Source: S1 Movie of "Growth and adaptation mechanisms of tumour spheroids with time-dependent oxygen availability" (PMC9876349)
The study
The authors grow spheroids of human melanoma cell lines in constant normoxia (21% oxygen), constant hypoxia (2% oxygen), or with a switch between the two, and combine imaging with mathematical models of growth and internal structure.

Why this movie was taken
Most of the study's images are confocal end-points of fixed spheroids, so one spheroid cannot be followed over time. Here a living WM983b spheroid (seeded at 5000 cells per well on non-adherent agarose) was grown in hypoxia, moved to normoxia 2.5 days after seeding, and filmed in an IncuCyte S3 incubator microscope. Single panel, brightfield, 10x objective; the cells carry a FUCCI cell cycle reporter but no fluorescence is shown. The paper identifies the dark central region seen at the start as the necrotic core. One image per hour for three days; printed clock from 0d 0h 0m to 3d 0h 0m. Scale bar 400 µm; field 1.75 x 1.29 mm.

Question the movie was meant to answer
How do the size, shape and internal structure of the spheroid change, if at all, after oxygen is raised?

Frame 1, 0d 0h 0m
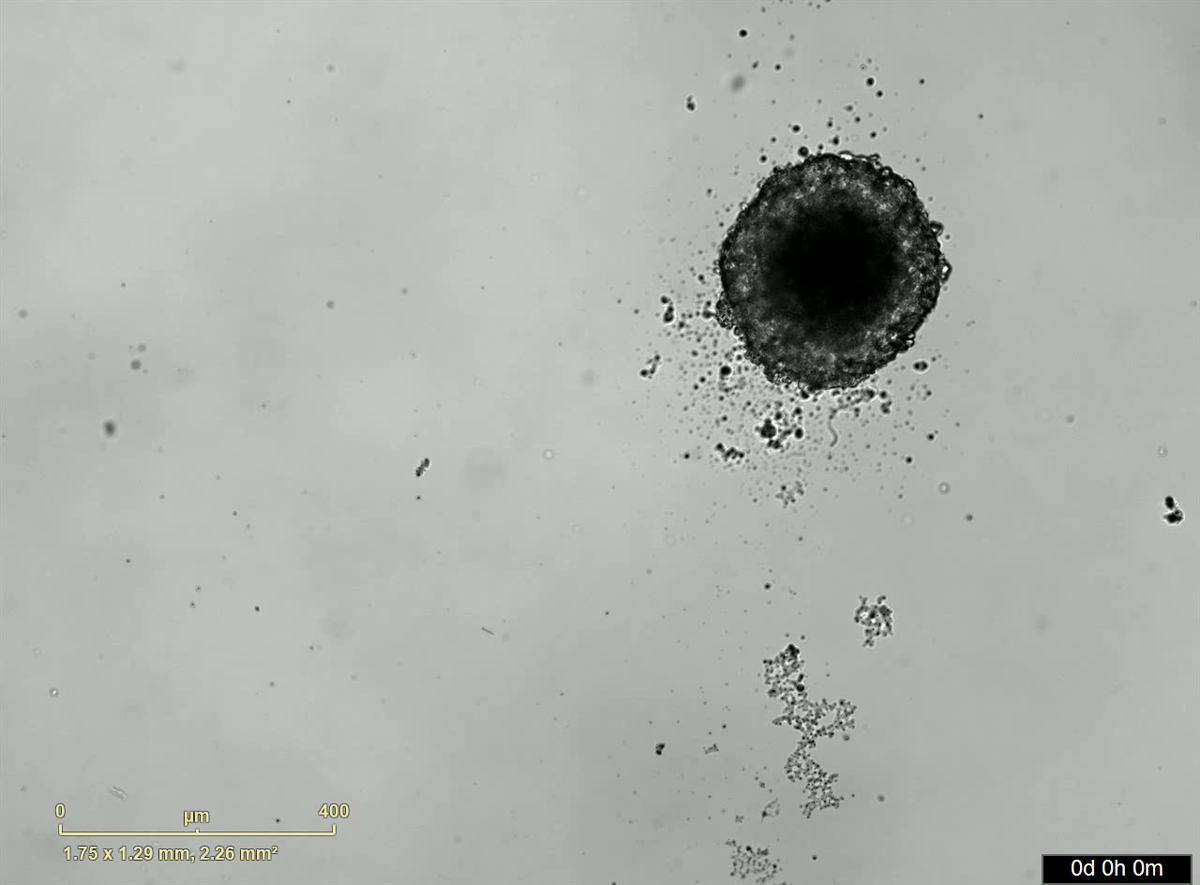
Melanoma cells denied a surface to grip have cohered into a ball with no blood supply, so oxygen and nutrients must diffuse in from the medium while every cell layer consumes them. Outer cells are therefore best placed to divide, and in other spheroids deeper cells arrest and the deepest die. At 2% oxygen the supply at the surface is low, so oxygen should run out closer to the edge. The move to 21% should let it reach deeper, and the question is whether the living rim thickens, the core changes, or the ball reorganises. Dead cells cannot revive, so any loss of core would need clearance, expulsion or replacement by living cells.

At the switch the spheroid is compact and nearly round, about 330–345 µm across. Its opaque centre, which the paper identifies as necrotic core, spans roughly 190 µm, leaving a more translucent rim about 70 µm deep, where cells are probably viable. Brightfield opacity also rises with thickness, so this boundary is approximate and says nothing about cell cycle state. Rounded cells bulge from the margin, while loose cells and fragments lie around it, probably shed or dead cells and some never incorporated after seeding. One frame cannot show whether the spheroid is growing.

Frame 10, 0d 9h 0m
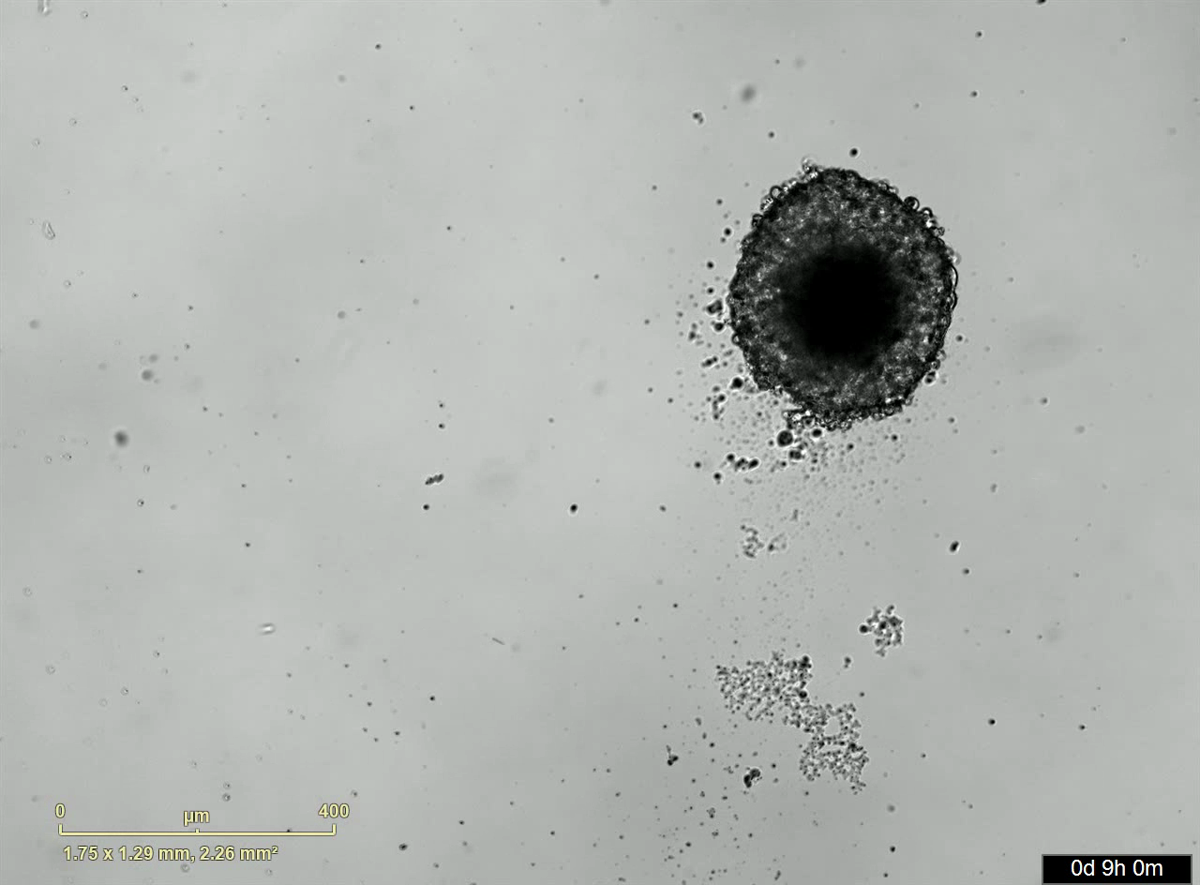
The living rim is reorganising while the core holds together, and the spheroid has probably begun to grow. Relative to the surrounding debris, it has extended about 40 µm toward its largest pile of loose cells, going from nearly round to roughly 330 by 385 µm, mostly after the first 4 h, and its outline now encloses about 10% more area. Oxygen crosses this distance by diffusion within minutes, so once the medium re-equilibrates, the hours-long pace reflects what cells do with it. The added area fits net growth, but uniform proliferation would not make the outline this lopsided, so cells are probably also rearranging and loosening their contacts. The spheroid could also have rolled to show a longer side.

Cells now bead along the margin as distinct rounded bodies, and the rim looks more translucent and granular, consistent with looser packing. The opaque centre has narrowed only slightly, by about 5%, and sits a little off-centre, with the rim thickest on the side away from the debris. Thinning of the overlying tissue could cause this narrowing, so it does not show dead cells being cleared. No core material is visibly leaving.

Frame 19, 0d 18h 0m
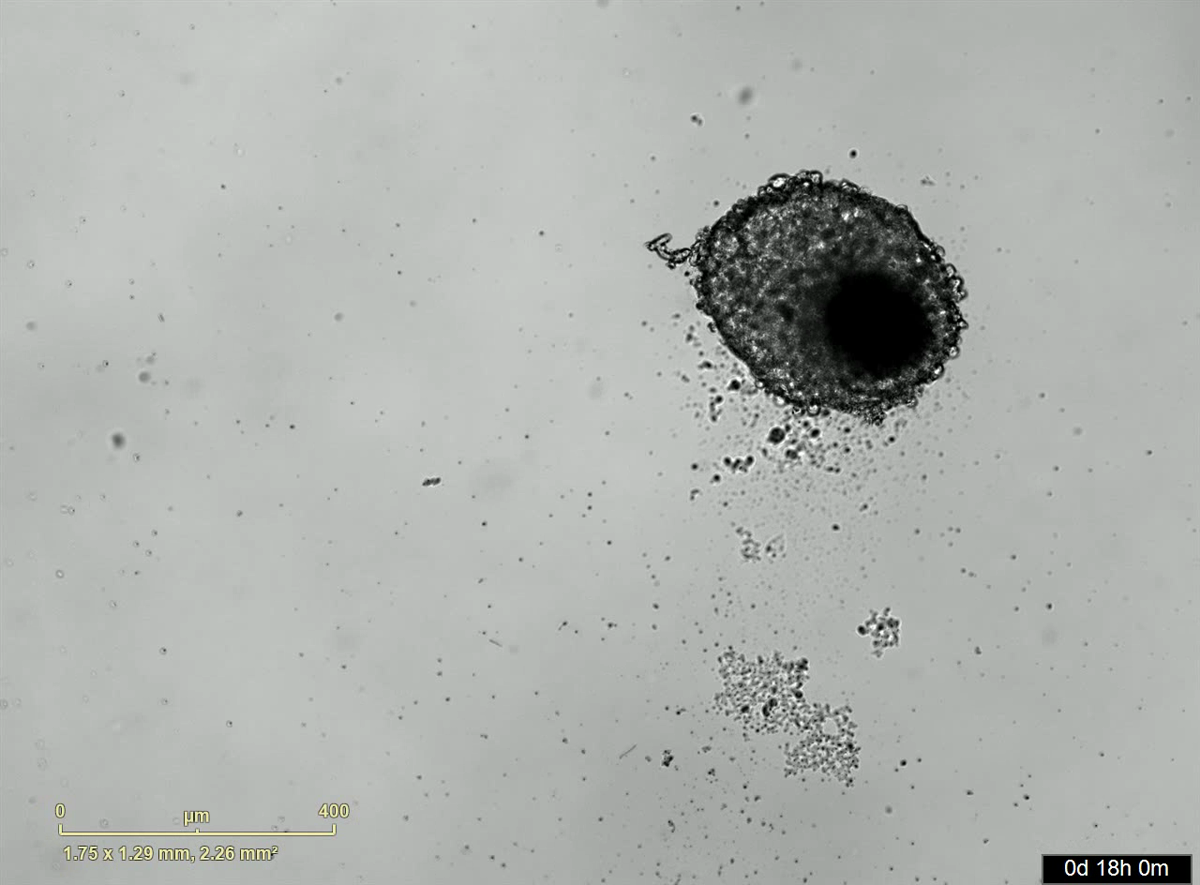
The spheroid is separating its living tissue from its dead core, and concentric layering has become polar. From about 14 h the core lies clearly to one side. Living cells form a translucent mass roughly 190 µm deep at one pole, while only about 40 µm of tissue covers the core at the other. A thickness shadow would stay central, so the displaced opacity supports the core being a distinct body. With thick tissue opposite it, the core no longer marks where oxygen should be lowest, so it is probably a relic of hypoxia. Living cells, cohering to one another, may be rearranging and crowding it aside.

Between 17 and 18 h the core–tissue axis turned by some 40°, apparently as a unit, so rolling contributes to the view and may exaggerate the shift. The extension toward debris was therefore not a lasting direction. The body is now about 335 by 420 µm and its outline has gained nearly a fifth in area since the switch, most of it before the turn; if it is roughly round in cross-section, its volume is up by about a quarter, so net growth is likely although its depth is unseen. The core looks slightly smaller and rounder, but no material visibly leaves it. A short chain of cells projects from the thick pole, loosely attached.

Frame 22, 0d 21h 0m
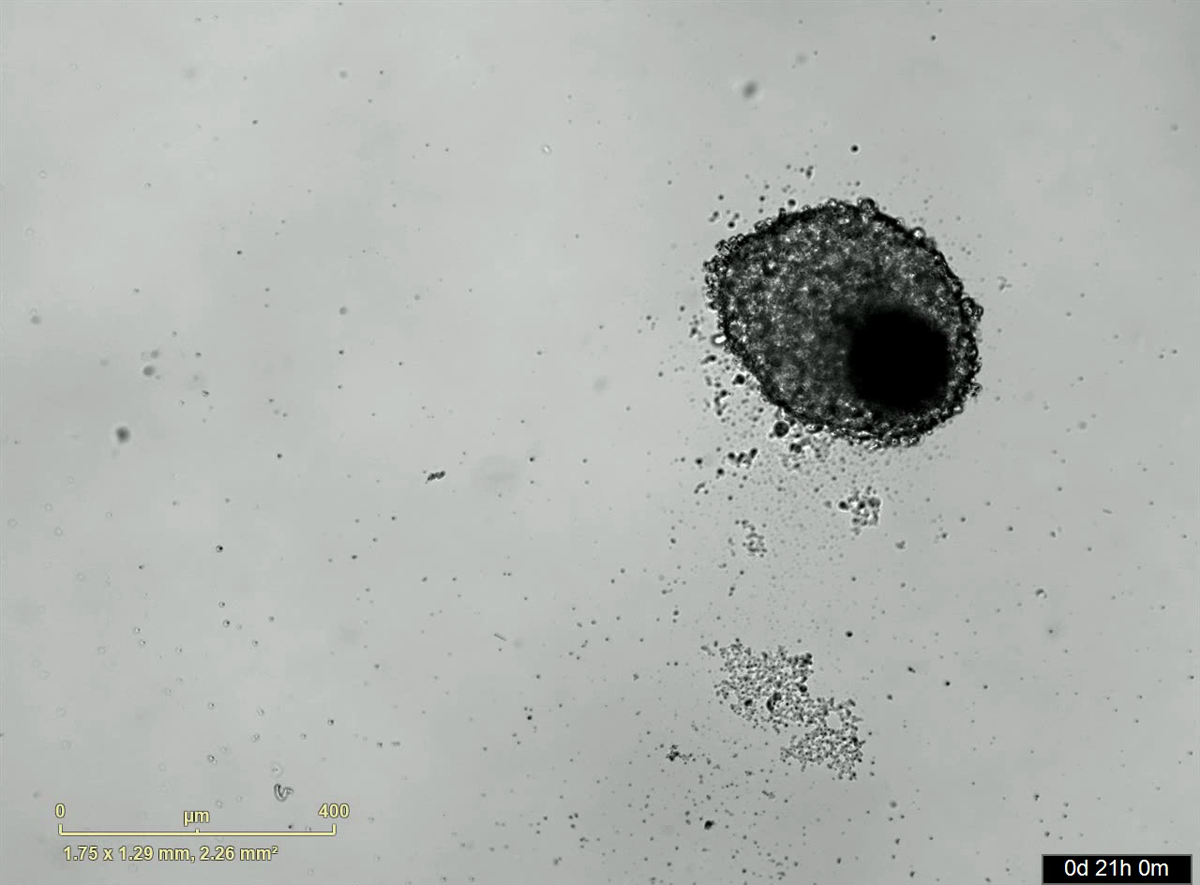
The living tissue continues to ease the dead core outward, now in small steps. The core's centre lies about 85 µm from the spheroid's own centre, against about 70 µm at 18 h, with about 35–40 µm of tissue still covering it at the near pole. While the spheroid rocks by nearly 20° and partway back, the core turns with it and stays about 150 µm across, so living cells probably still enclose and grip it. Its edge looks crisper, perhaps because the overlying tissue is looser or the viewing angle has changed. The outline enlarges by only 1–2%, too little to call growth over three hours.

At the thick pole, the projecting chain had shortened to a rounded clump by 19 h and was gone by 20 h. Its cells may have been pulled back in or shed, and the blunt corner left there favours neither. Between 20 and 21 h the whole spheroid slid roughly 50 µm, uncovering debris behind it, while a loose clump jumped about 170 µm toward it. Both lie unanchored on the agarose, so the shift is probably passive, not migration.

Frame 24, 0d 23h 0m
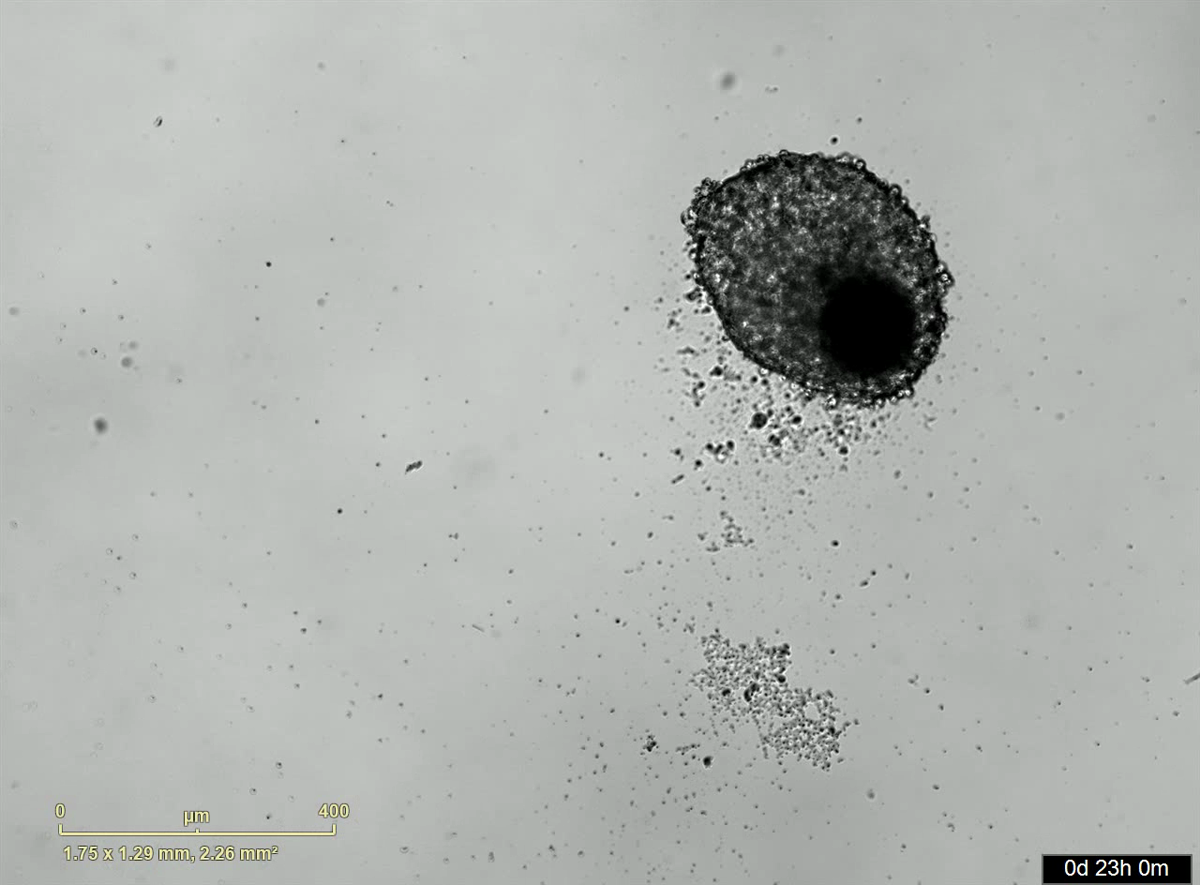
The spheroid keeps its polar architecture and shows no measurable growth over these two hours, an interval too short to tell whether the core is still moving outward. Living tissue of about 35–40 µm still covers the core at its near pole, the core's centre lies about 90 µm from the spheroid's, only slightly farther than before, and the core measures roughly 140–150 µm, too close to the last value to call shrinkage.

Between 22 and 23 h the axis turned by about 10–15°, and a small dark spur on the core's tissue-facing side turned with it. This supports the core being gripped by the surrounding cells rather than rolling freely inside them.

A few rounded cells stand out at the corner of the thick pole, suggesting weak cohesion there, though whether they will shed is unclear. The spheroid slid back by 55–60 µm over the two hours, most of it by 22 h, about undoing its slide of the hour before. A loose clump instead moved a further 65 µm toward the spheroid, into the debris at its flank, and then spread apart. Such movement fits passive drift on non-adherent agarose, and the debris nearby need not be newly dead cells.

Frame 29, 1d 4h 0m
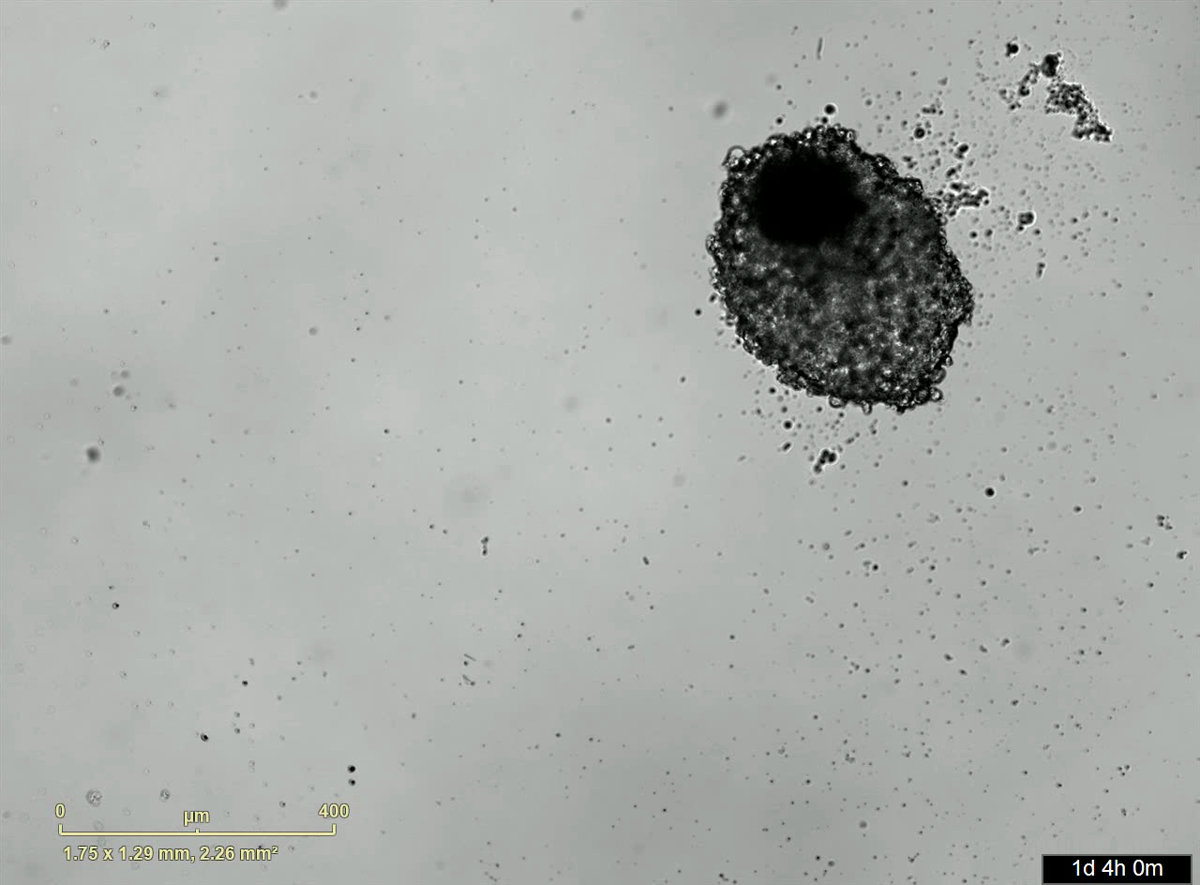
The spheroid grows while its polar structure survives a rough mechanical test, with the core held firmly in living tissue near one pole. From 0d 23h to 1d 3h, after another small turn in the first hour, the living tissue opposite the core deepens from about 200 to 240 µm, the core's centre moves from about 90 to 108 µm off the spheroid's centre, and the projected area rises by some 6%. Growth of the living mass away from the core, as well as any rearrangement, could therefore leave the core ever nearer one pole.

Between 1d 3h and 1d 4h the core–tissue axis reverses by nearly 180°, while the large loose sheet breaks up or leaves and debris is redistributed all around. A glassy body beside the core appears to reverse with it, so the spheroid probably swung round in plane. The whole field also jumps by about 50 µm, and a companion spheroid of another line turns over in the same hour of its own film, so the plate was probably handled; cells could hardly drive so sudden a change.

The core remains covered by roughly 35 µm of tissue, with no visible breach. It now looks broader, about 160 by 135 µm, which a new viewing angle could explain. The body is near 345 by 450 µm, its area about 30% above that at the switch. More rounded, glassy cells bead the margin from about 1d 2h; they could be dividing, blebbing or loosening, and brightfield cannot distinguish these.

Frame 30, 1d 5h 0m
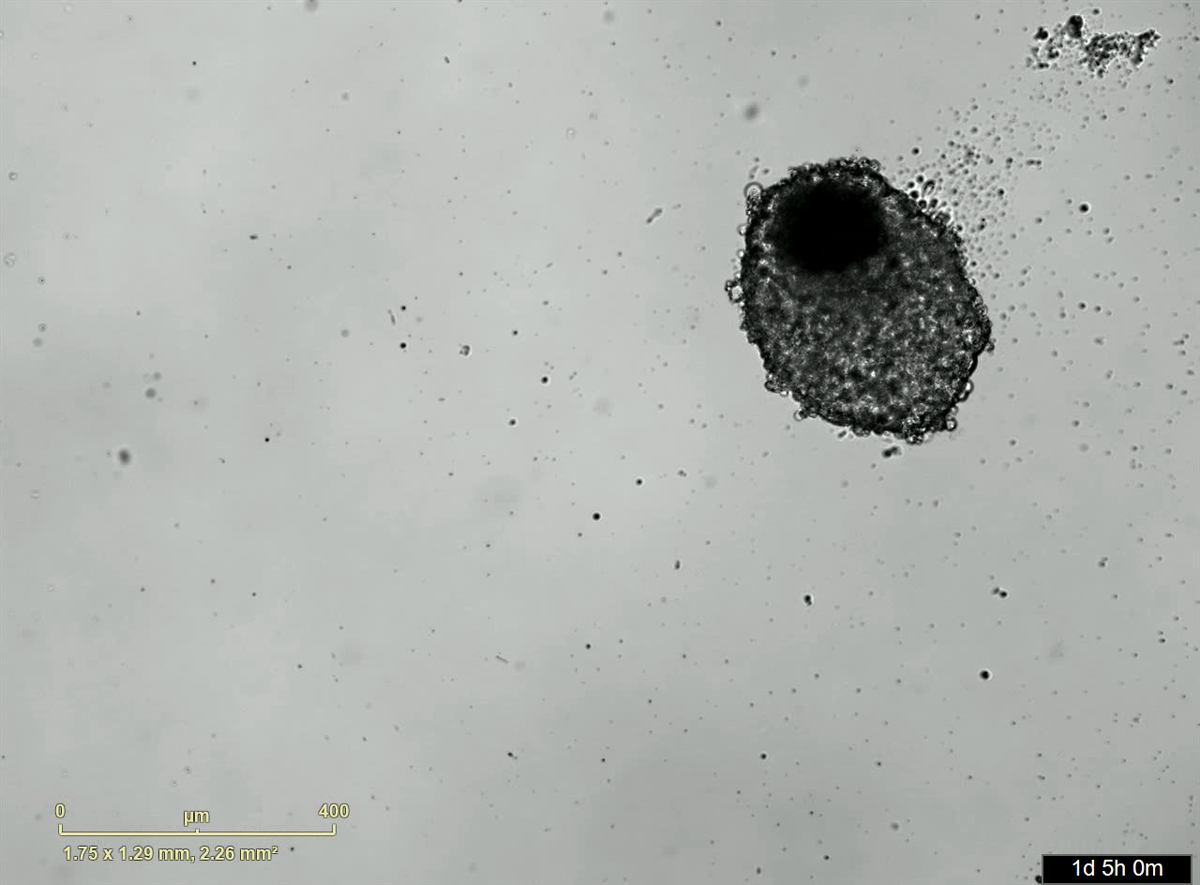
The spheroid has settled after its abrupt turn and kept its polar structure, so the displaced core is a feature of the tissue rather than a product of that disturbance. The core–tissue axis changes by no more than a few degrees, the core stays about 155 by 135 µm under roughly 35 µm of tissue, and the outline, about 345 by 450 µm, does not measurably change within the hour. The core's small spur is less distinct, perhaps because of a slight tilt or changed focus.

The surface is livelier. One glassy body of about 25 µm persists at the corner beside the core, and another has become prominent along the flank; these may be blebs or swollen, dying cells rather than divisions. Between them the margin looks somewhat smoother, as if loosely held cells or fragments had been stripped away or drawn in.

The clump touching the flank has dispersed, leaving many fine particles, while the larger sheet and the spheroid have moved apart. Gentle flow probably explains this better than cell migration, and the particles need not be core contents.

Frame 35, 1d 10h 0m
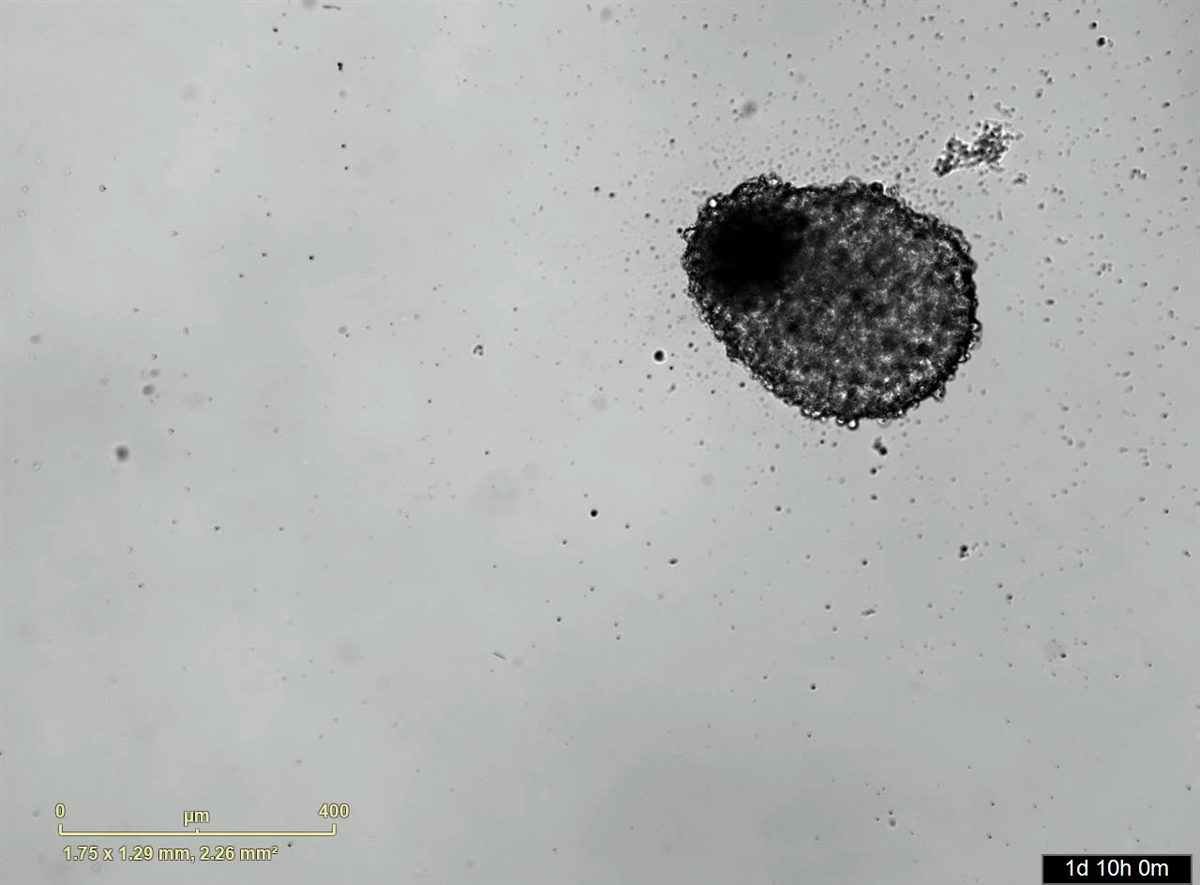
The living tissue carries the dead core still closer to the surface. Since 1d 5h the distance between the core's centre and the body's has grown from roughly 110 to 135 µm, mostly after 7h, and the tissue covering it has thinned from about 35 to 20–25 µm. A shallow notch beside the core now begins to set off a core-bearing lobe. Living cells that cohere to each other more strongly than to dead material would probably squeeze it outward this way, although a tilted view could exaggerate the shift.

The core turns with the tissue as the spheroid rocks about 30° one way, then 70° back, so it still appears gripped. Its outline is now more diffuse, about 140 by 115 µm, so its opaque area is smaller than at the switch; thinner tissue above and below it, tilt or loss of dense material could explain that, and no material visibly escapes.

The thick pole comes to a point at 6–7h, then rounds off, consistent with cohesion or turning. The body is near 350 by 455 µm. Its area is about a third greater than at the switch, and its volume perhaps 40% greater if it is round in cross-section, so the living tissue has very probably grown.

